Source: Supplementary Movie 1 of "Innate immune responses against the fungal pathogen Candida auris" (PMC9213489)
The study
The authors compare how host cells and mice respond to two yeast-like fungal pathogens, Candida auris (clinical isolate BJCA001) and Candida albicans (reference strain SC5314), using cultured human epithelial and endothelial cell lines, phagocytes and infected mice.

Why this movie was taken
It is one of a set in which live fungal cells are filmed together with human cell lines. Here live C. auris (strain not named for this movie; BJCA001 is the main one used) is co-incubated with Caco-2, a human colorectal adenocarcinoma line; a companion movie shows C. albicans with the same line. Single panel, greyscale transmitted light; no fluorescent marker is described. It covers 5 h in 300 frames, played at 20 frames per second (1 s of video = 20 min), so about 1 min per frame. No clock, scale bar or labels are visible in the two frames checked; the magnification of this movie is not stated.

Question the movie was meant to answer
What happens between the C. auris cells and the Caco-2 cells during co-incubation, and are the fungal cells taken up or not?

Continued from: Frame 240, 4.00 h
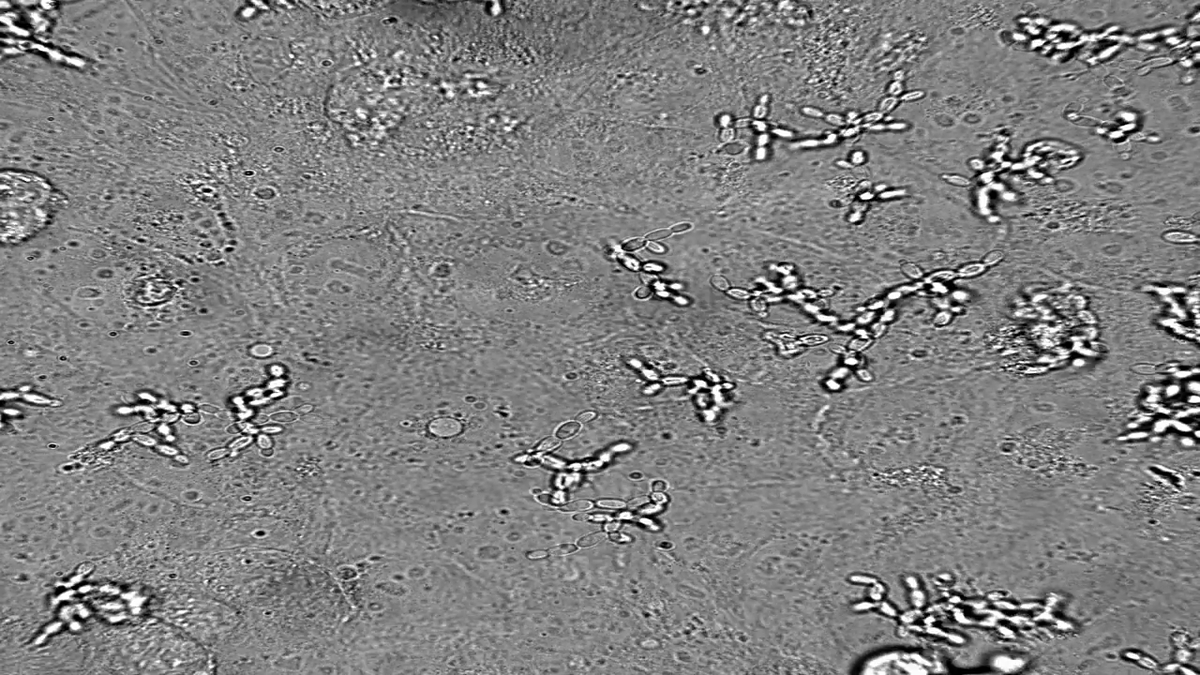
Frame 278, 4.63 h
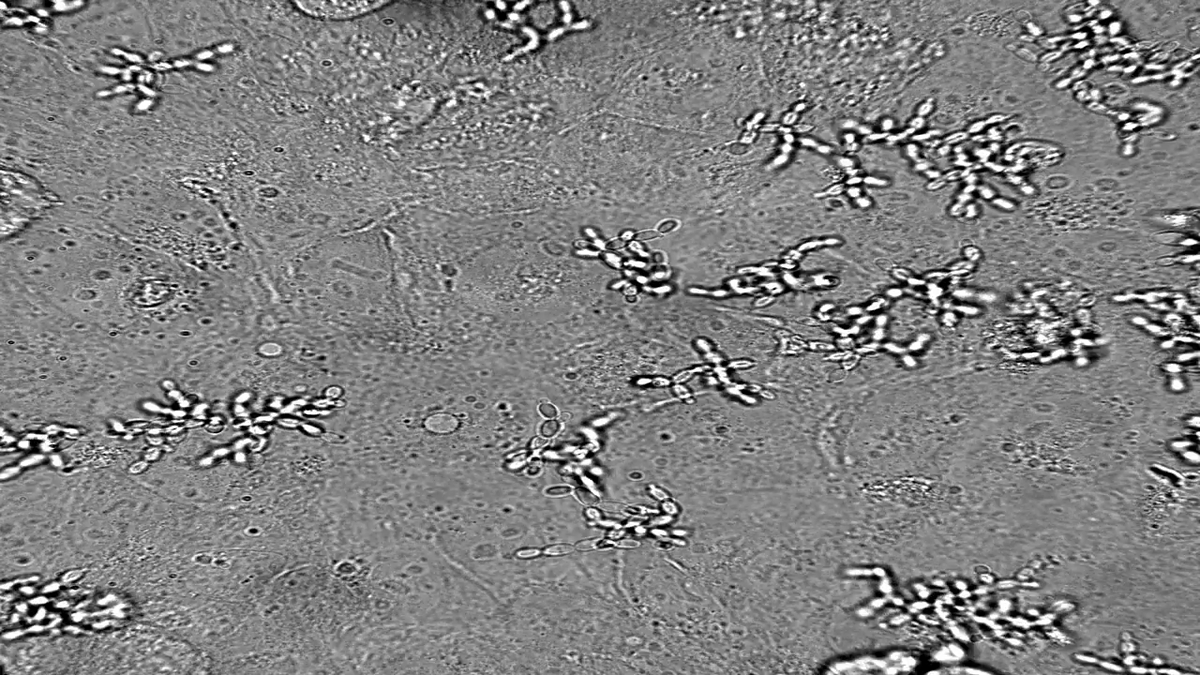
The C. auris yeasts continue budding and merging into denser clumps, still without clear uptake. Beside the rounded granular host cell, a branched chain approaches the bushy clump attached there, touches it by about 4.33-4.41 h and is still joined at 4.63 h. Two neighbouring clumps on the opposite side of the sheet likewise close their gap at about 4.2 h and remain largely together. Added side branches and drift probably both contribute, with entanglement or cell-cell adhesion possibly holding them.

The central network is unstable: it parts by about 4.10 h, touches again, then loses one group while the rest folds into an open ring by 4.63 h. The collapsed yeast remains a crumpled outline beside it. Constrictions persist, with no clear hyphae.

Fine lines become clearer in the Caco-2 sheet, including away from yeasts. They lack yeast-like constrictions, so they are probably host margins, folds or retraction fibres, though focus may contribute. The refractile host body beside the lower clump looks more lobed, consistent with blebbing, but fungal damage remains unproven.

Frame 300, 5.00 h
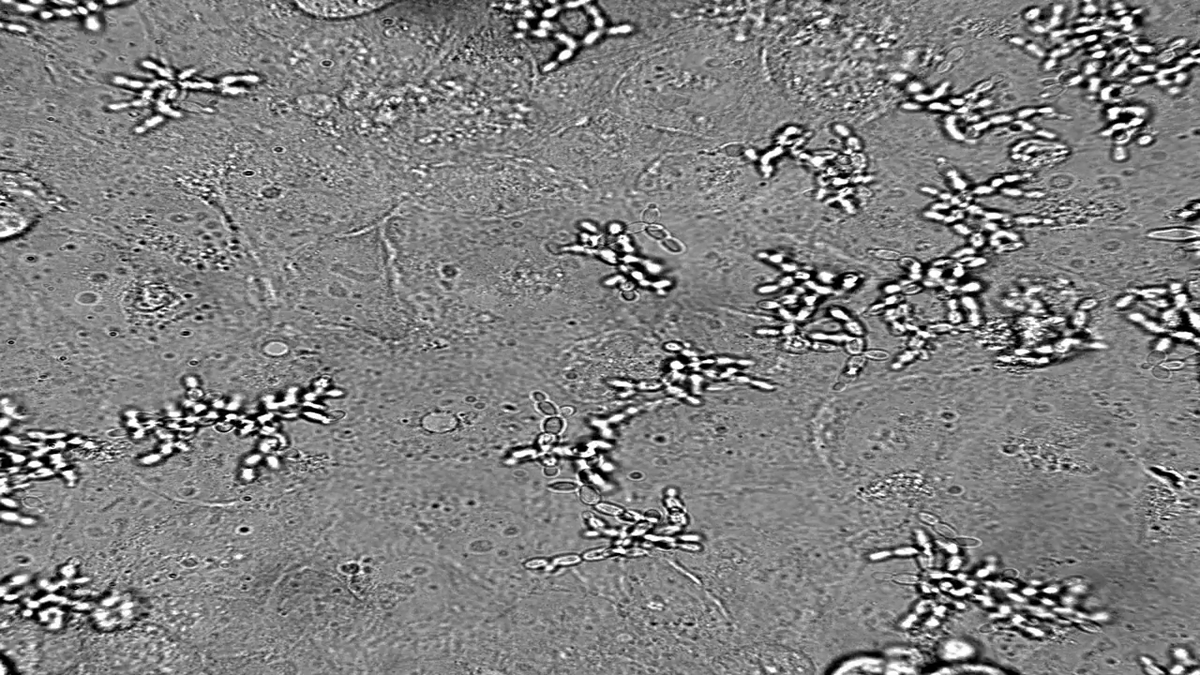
The C. auris clump on the rounded granular host cell lets go of it at the end of the movie, the plainest sign that these yeasts were outside. Most of the chain that had joined the clump parts from it at about 4.65 h, leaving an arm behind. From about 4.83 h the bushy clump stretches, and by 4.90 h it splits into two halves that move off either side of the host cell. That leaves the cell's granular outline largely bare and intact to 5.00 h, although yeasts had been at its edge for most of the five hours. The lower half then reaches the former ring group by about 4.97 h. By contrast, yeasts still flank the large granular host cell.

Nearby, a middle group touches its neighbour at 4.70-4.75 h, lets go by 4.82 h and meets the ring group by 4.88 h. By 5.00 h the yeasts there have regrouped, with part of the ring probably leaving with the middle group. Such quick regrouping fits weak contacts disturbed by fluid, while mother-bud junctions hold many branches together.

Over five hours, these yeasts multiplied as constricted chains with no clear hyphae. That favours extracellular growth on the epithelium, but one transmitted-light plane cannot exclude rare uptake.

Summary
*C. auris* grows on the Caco-2 sheet as budding yeast whose daughters often stay attached, so single cells and mother-bud pairs become branched clumps. At 0.00 h they are mostly scattered singles and pairs. By 1.09 h many are groups of three or four, by 2.09 h many chains have five or more ovals, and by 5.00 h dense, bushy clumps dominate. One followed bud emerged at about 0.54 h and was a full oval by 0.84 h. Constrictions persist, with no germ tubes or clear hyphae. In the companion movie, *C. albicans* on Caco-2 already has long filaments by about 1 h.

Chains also tilt, pivot and drift within minutes (1.05–1.20 h, 2.04–2.09 h), too fast for growth. Many are therefore loosely held and probably moved by fluid. Clumps met, split and exchanged partners from about 2.5 h to the end, so growth and collision both shape them, and tilting and merging make cell counts approximate.

The epithelium spread into its gap, which closed in view by about 1.3 h. Most of the sheet then persisted, with granular patches largely intact and finer lines showing late. Widespread host death was not visible.

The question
The movie answers this partly. *C. auris* mainly multiplies beside or on the Caco-2 cells, and I saw no clear uptake. The best evidence is release: a rosette leaves the rounded granular host cell at 2.84–2.86 h, and its remaining bushy clump comes off at 4.83–4.90 h, leaving the host outline intact. Mobility agrees, since chains touching host cells swing about one end (0.79–0.82, 1.05, 1.09–1.10, 1.14–1.20 h). No enclosing membrane was visible.

However, one transmitted-light plane cannot separate yeasts above a cell from yeasts inside it, so rare uptake remains possible. Lasting contact does not prove adhesin binding, and host killing is not resolved.

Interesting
1. *Daughters stay joined.* Constricted, branching chains suggest delayed septum separation, as reported for some isolates (PMC4990711), or a response to these conditions. I am fairly confident of the joining, not its cause. Test with chitin staining, added chitinase, and growth in the same medium without host cells.

2. *Contact is local, uneven and reversible.* Chains at granular host cells kept one end in place while others drifted, which could mean adhesion to altered or dying cells, or simple snagging. Yet one such cell finally lost its clump. Confidence is moderate for local holds and low for preference. Test with controlled flow, viability dyes, adhesin mutants and inside-outside staining with confocal imaging.

3. *One yeast lyses.* A yeast swelled from about 2.1 h and collapsed within a minute at 3.70–3.71 h, leaving a crumpled outline beside an intact neighbour. Confidence is high for the collapse, low for its cause, which could be a wall defect or osmotic failure. Test with a viability dye and wall stain, with and without host cells.

4. *The epithelium changes too.* The gap closed early despite nearby yeasts. Later, sharper lines could be margins, folds or retraction fibres, and one rounded host body was two-lobed at about 1.1 h and single again by 1.84 h, from blebbing or division. Confidence is high for early spreading, low for the rest. Test with fungus-free controls, membrane and nuclear labels, and LDH release.

